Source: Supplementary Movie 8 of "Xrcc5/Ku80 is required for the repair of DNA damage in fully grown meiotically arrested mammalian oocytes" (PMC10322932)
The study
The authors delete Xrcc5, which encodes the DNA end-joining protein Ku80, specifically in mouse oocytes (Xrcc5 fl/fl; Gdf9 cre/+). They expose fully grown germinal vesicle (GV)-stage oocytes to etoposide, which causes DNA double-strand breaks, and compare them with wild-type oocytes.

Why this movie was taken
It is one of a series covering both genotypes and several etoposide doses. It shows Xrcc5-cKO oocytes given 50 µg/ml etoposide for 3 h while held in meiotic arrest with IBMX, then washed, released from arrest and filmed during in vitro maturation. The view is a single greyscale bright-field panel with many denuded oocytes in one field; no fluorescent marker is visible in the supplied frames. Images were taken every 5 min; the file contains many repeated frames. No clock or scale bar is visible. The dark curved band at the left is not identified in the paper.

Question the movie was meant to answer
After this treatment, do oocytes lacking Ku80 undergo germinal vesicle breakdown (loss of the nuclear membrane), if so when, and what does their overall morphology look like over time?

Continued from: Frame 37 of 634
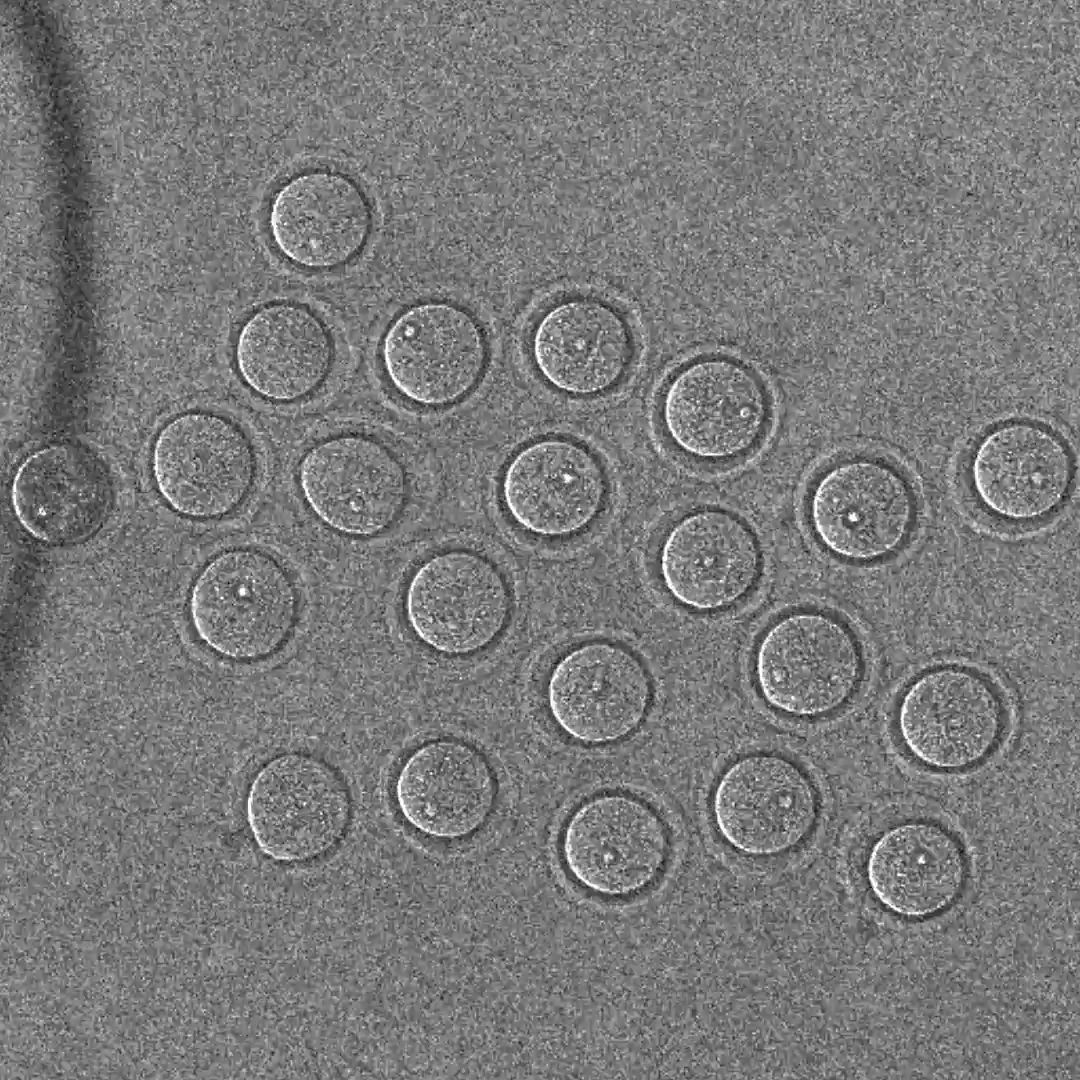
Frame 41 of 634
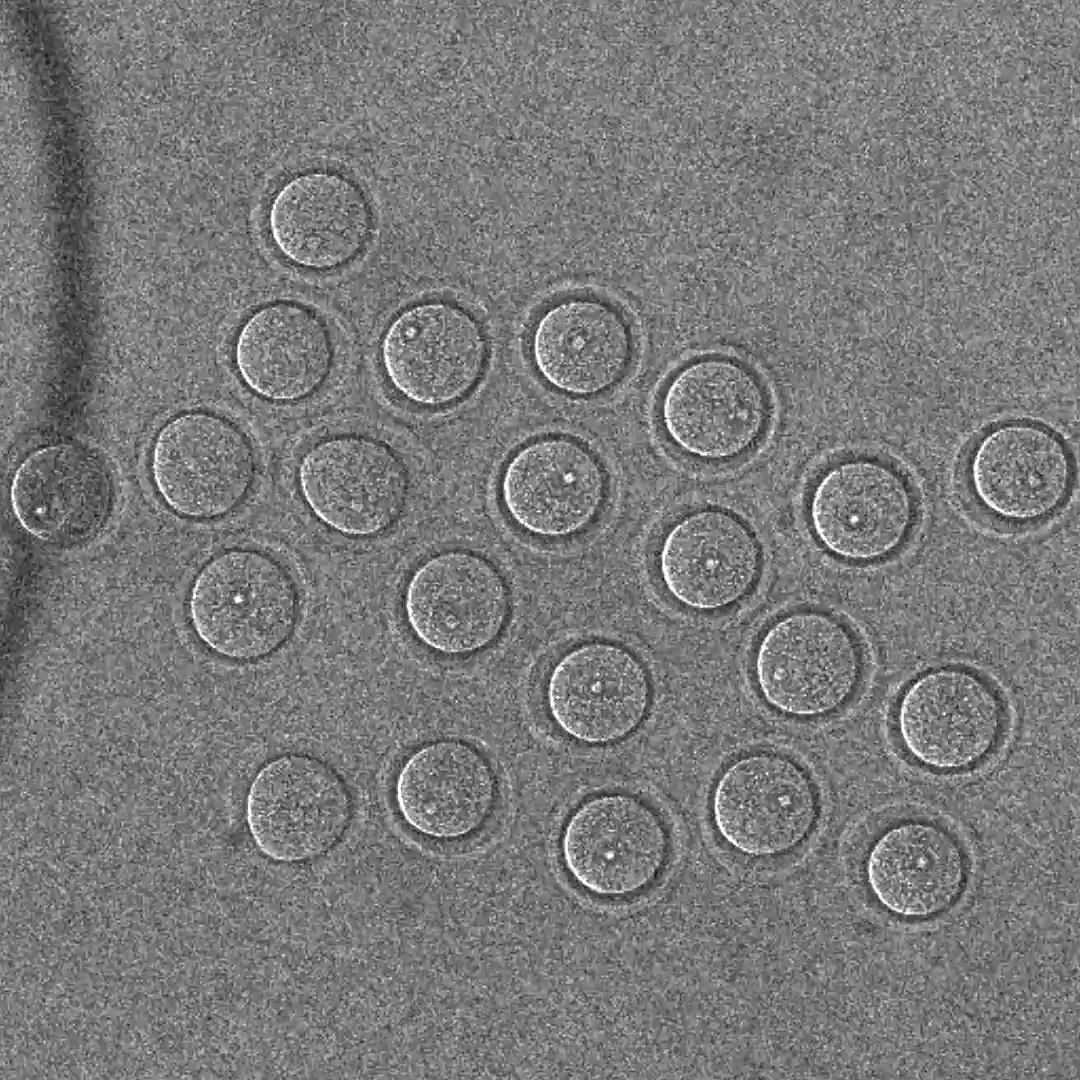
The oocytes are still predominantly in prophase I, and nothing here shows a wave of germinal vesicle breakdown. The lower-middle nucleoli are brighter again, as expected if intact nucleoli had only drifted out of focus. The oocyte left of the group's centre whose nucleolus faded just after the start shows a pale, rounded one again, low in the cell where it was at first, so that fading was optical and its nucleus is probably intact.

The slightly oval oocyte nearby has lost sight of its ring-like nucleolus, as has one at the opposite outer edge, and another near the upper edge has blurred. Dispersal at breakdown could do this, but these losses coincide with nucleoli sharpening elsewhere, so a shared focus change is likelier. The oval cell and the outer-edge cell are the ones to follow for sustained loss.

The oocytes keep their size and smooth surfaces, and the slightly flattened lower-edge cell has not begun to shrink. The interval adds only five minutes, too little to strengthen the case for a DNA-damage checkpoint.

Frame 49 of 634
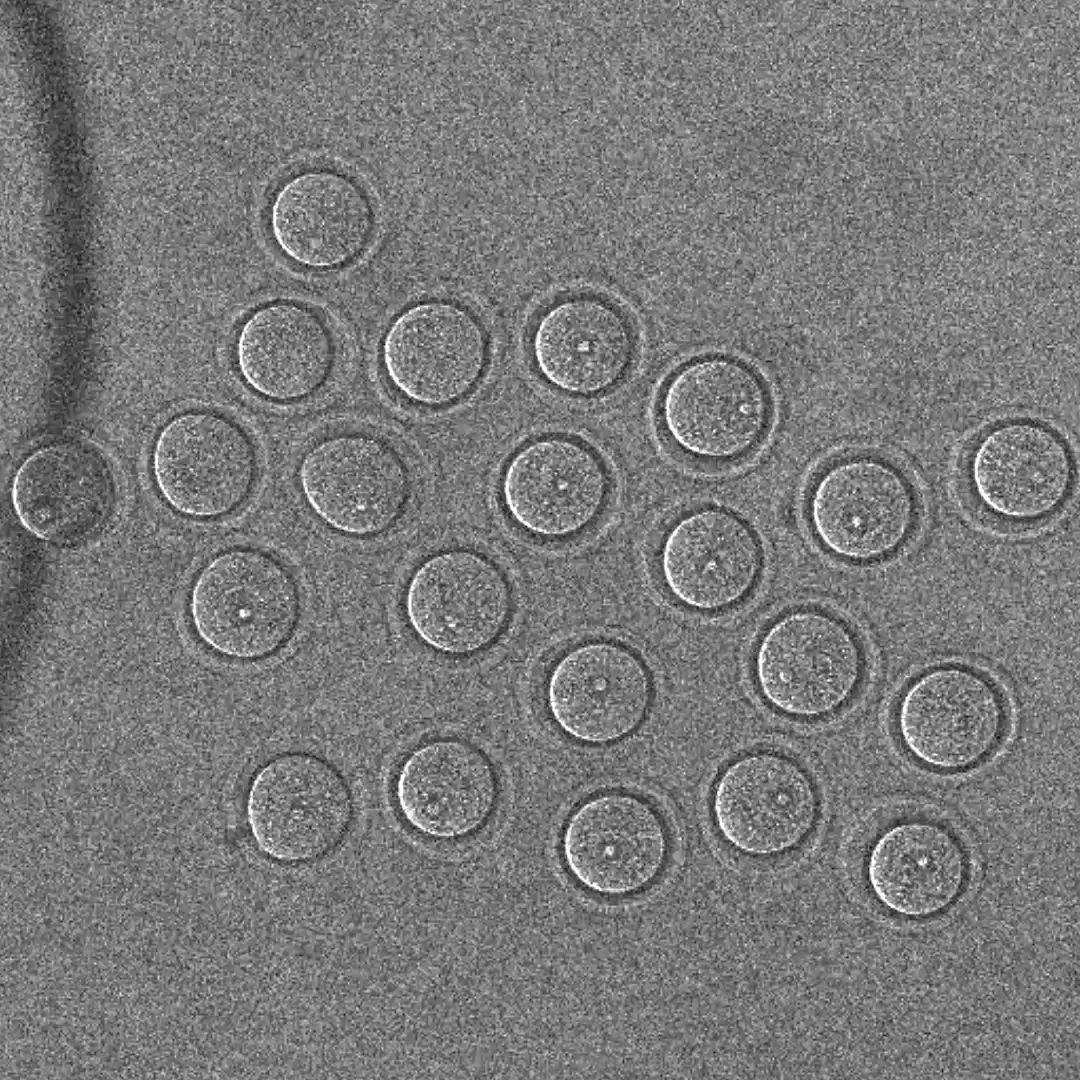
The oocytes remain mostly in prophase I, and the oval cell I asked to follow no longer looks like a breakdown candidate: a compact nucleolus has come back near its lower cortex, so its earlier loss was not dispersal. The opposite outer-edge cell shows only a vague structure and stays unresolved.

Some nucleoli are actually moving. The one in the left-hand oocyte crossed from one side of the cell's centre to the other early in the interval, about 12 µm within five minutes if these cells are 75–80 µm wide, then stayed put. The central oocyte's held its off-centre place until the last five minutes, then jumped about 7 µm inward and became less distinct. Either the whole germinal vesicle is being pushed, probably by actin-driven cytoplasmic activity, or the nucleolus is moving inside it; the unresolved envelope leaves this open.

In an upper-row oocyte, a clear off-centre nucleolus faded progressively and is now invisible. It is the new candidate for breakdown, but similar losses have reversed. The cells remain round and unfragmented.

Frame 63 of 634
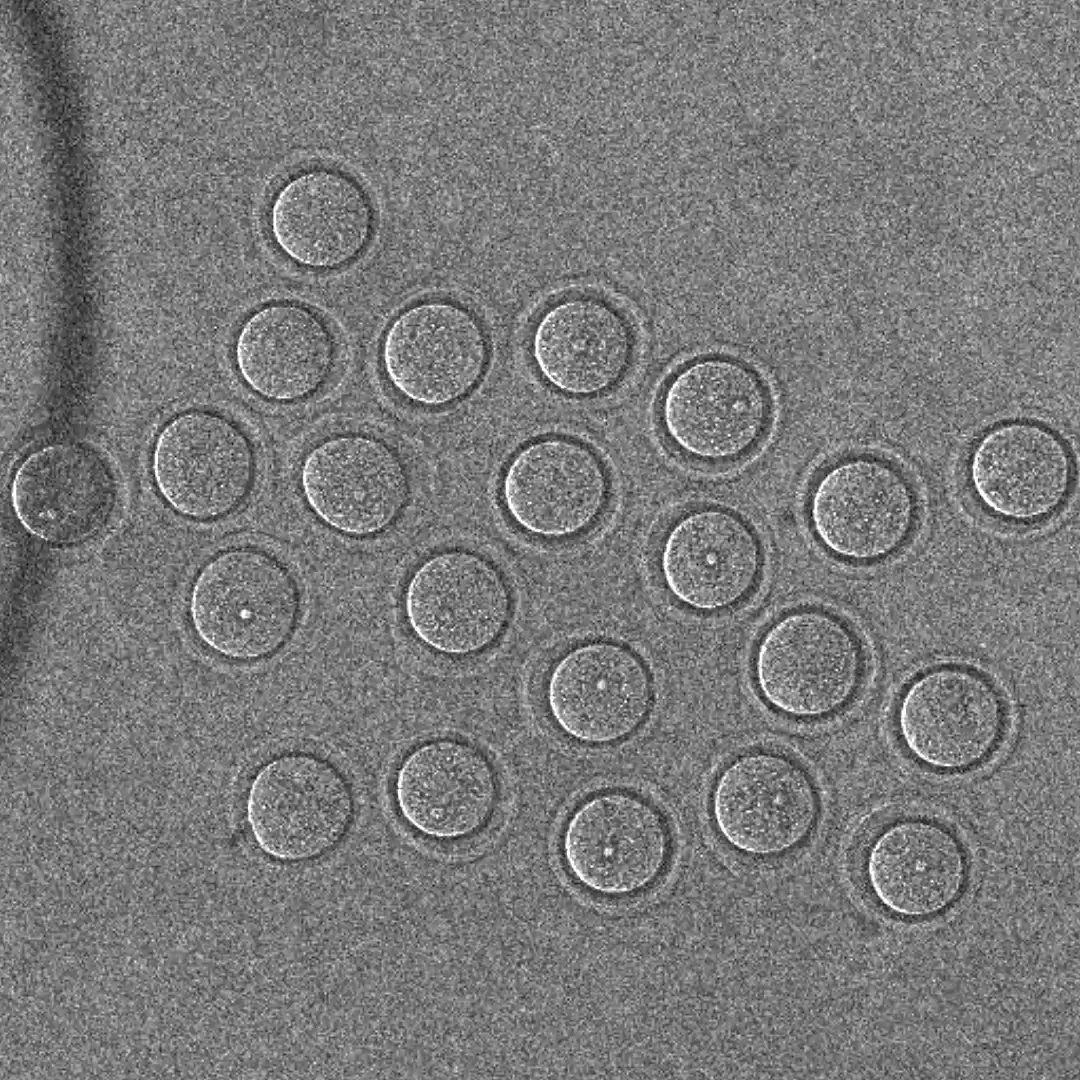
Several oocytes are probably starting to resume meiosis. The central oocyte is the best example: its nucleolus, which had jumped inward, disappeared early in the interval and stayed missing. The upper-row candidate has not regained its nucleolus either. On the right, one compact nucleolus became pale and ring-like, then could no longer be seen, and a neighbour's off-centre ring faded and vanished. Rising CDK1–cyclin B could produce this sequence by disassembling the nucleolus as the envelope opens, and movement in depth is less likely when the losses persist.

The group is not acting in unison. Compact nucleoli persist in the left-hand, lower-middle and several other oocytes, which are probably still in prophase. The oval cell's nucleolus has shifted inward and become a pale ring, so its nucleus or nucleolus is still mobile.

The interval covers 15 minutes and ends about 75 minutes into filming. Untreated oocytes of both genotypes, filmed separately, have mostly lost their nucleoli by this point, so this group may be slightly late, although the time between washout and filming is unknown. All cells remain round and unfragmented, so the damage has caused no visible deterioration.

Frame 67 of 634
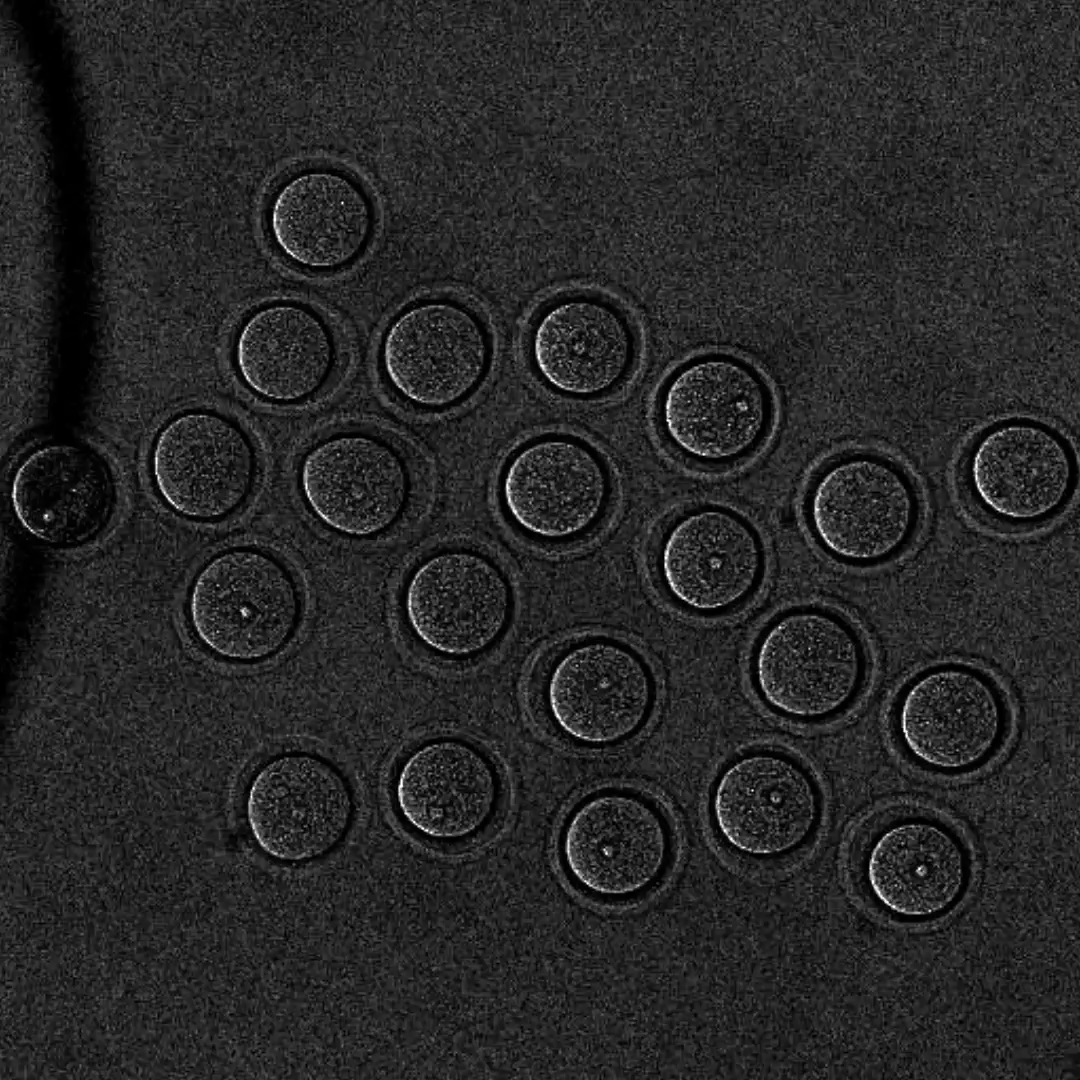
About half of the oocytes still have a recognisable nucleolus, so these are probably still in prophase I, while the central candidate and several others, especially on the right and upper left, still show none. That continued absence is compatible with CDK1-driven nucleolar disassembly and germinal vesicle breakdown, but several of these cells never showed a clear nucleolus and cannot be counted as having resumed meiosis.

In a lower-right oocyte, a vague spot has resolved into a distinct ring-like nucleolus, and the lowest cell at the edge of the group also has a sharper one. The lower-left outer oocyte now has a faint central ring, favouring an intact nucleus there. One lower-middle nucleolus has dimmed without moving; because illumination and focus changed together here, this is not evidence of dispersal.

The oocytes remain round and unfragmented. The interval is too short, and the mixture too uncertain, to show either synchronous release or a DNA-damage block.

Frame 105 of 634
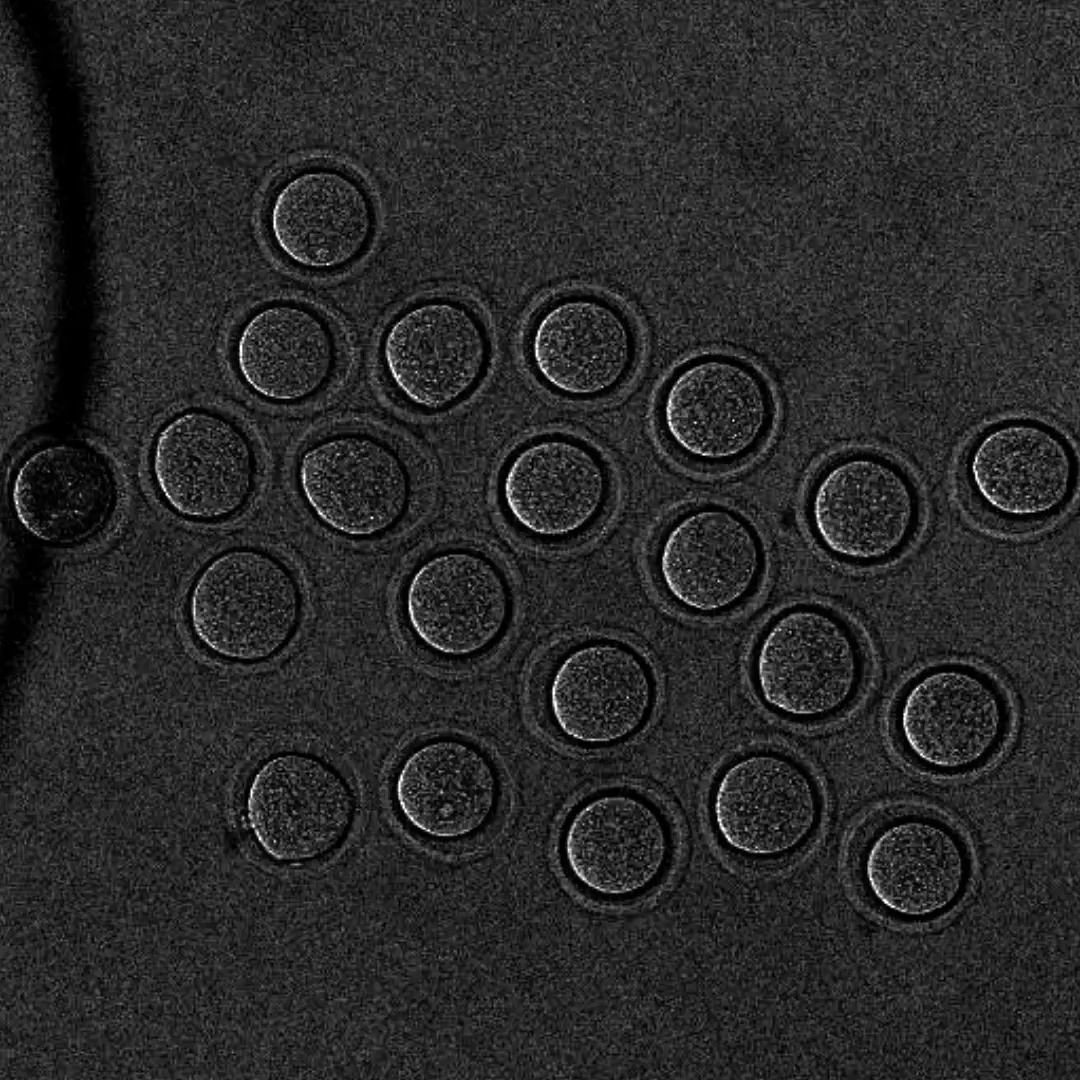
Most of these Ku80-deficient oocytes are now very probably resuming meiosis. The compact nucleoli in the lower-middle and lower-right cells go first, followed by the left-hand cell, the one at the dark band, the central-right cell and then several outer-edge cells, nearly all between about 80 and 110 minutes of filming. They do not return, and cell outlines stay sharp, so defocus is a poor explanation. Rising CDK1–cyclin B probably disassembled the nucleolus and lamina together, though the envelope itself remains unresolved. The lower-middle dimming I left open as optical was probably early dispersal.

One lower-row oocyte keeps a ring-like nucleolus that has moved toward its cortex, and the topmost cell shows a faint cortical spot; both may still be in prophase. Thus this damage does not impose a complete G2/prophase block. A modest delay is possible: wild-type oocytes given the same etoposide, filmed separately, mostly lost their nucleoli by about an hour, but one field of each is weak evidence.

Several oocytes have become slightly angular or flattened, possibly through cytoskeletal remodelling after breakdown. The lower-left cell also has small bumps at its edge, worth following for blebbing, but none has fragmented.

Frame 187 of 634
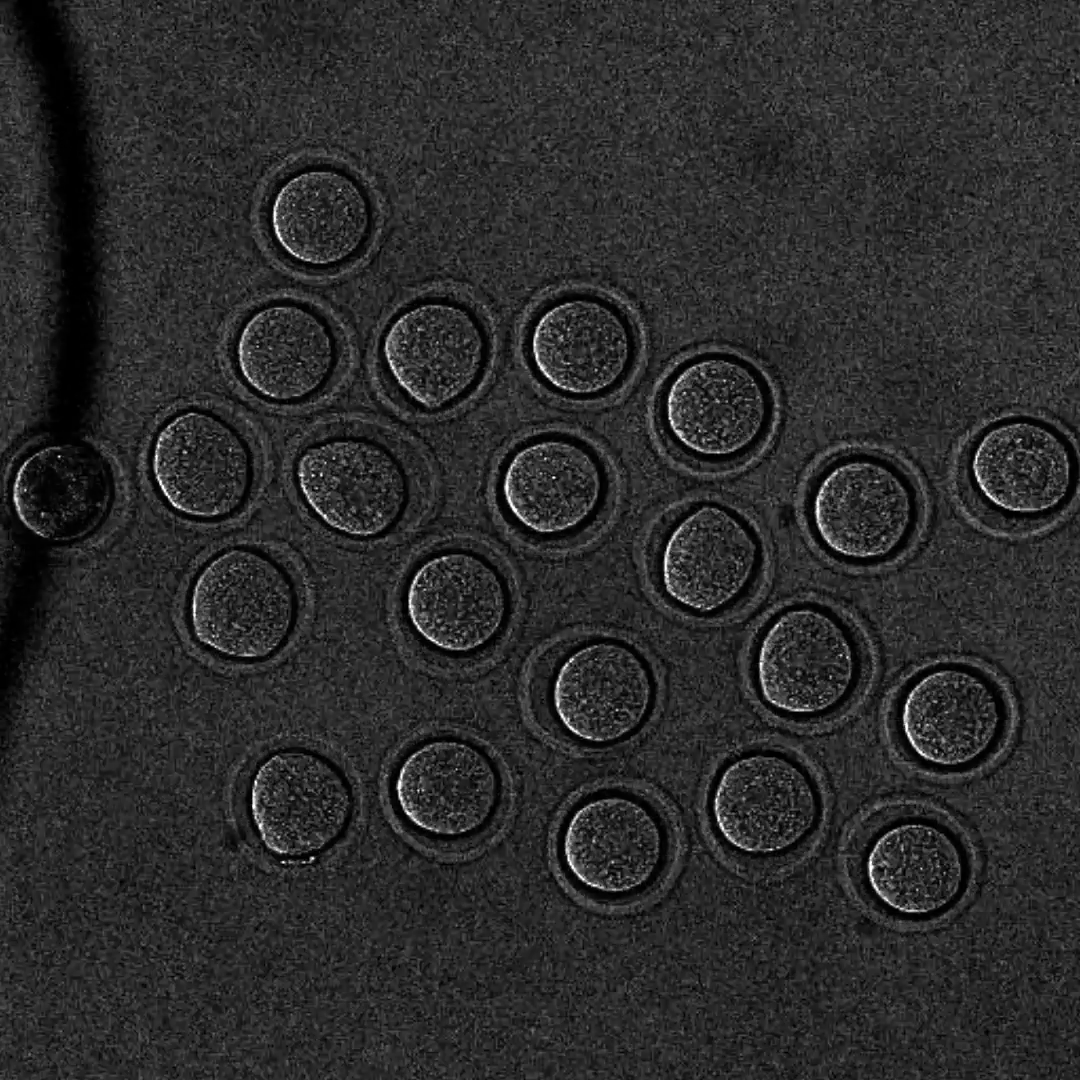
The last visible prophase holdouts have now probably resumed meiosis, and there are three of them. The topmost cell loses its cortical nucleolus early in the interval, about 150 minutes into filming. An upper-left oocyte that had not shown a clear nucleolus reveals a compact one, which shifts toward the cortex and disappears at about 185 minutes; its nucleus had evidently been out of focus. The lower-row oocyte keeps a compact one until about 200 minutes, then loses it while its outline stays sharp. With no convincing nucleolus left anywhere, germinal vesicle breakdown is probably near-complete across these Ku80-deficient oocytes, so their breaks have not held CDK1 down. The lag may reflect slower cyclin B–CDK1 build-up in individual cells.

The oocytes should now be condensing chromosomes and assembling spindles, which bright-field does not resolve here; no polar body is visible. Several become more angular: a right-of-centre cell develops pointed ends, and an upper cell a blunt tip. In other work, actin remodelling softens the cortex after breakdown, which may contribute. The lower-left cell's side bumps disappear, while the row of small bodies along its lower edge, present since early in the interval, remains, so limited blebbing or adherent debris is possible. No cell fragments.

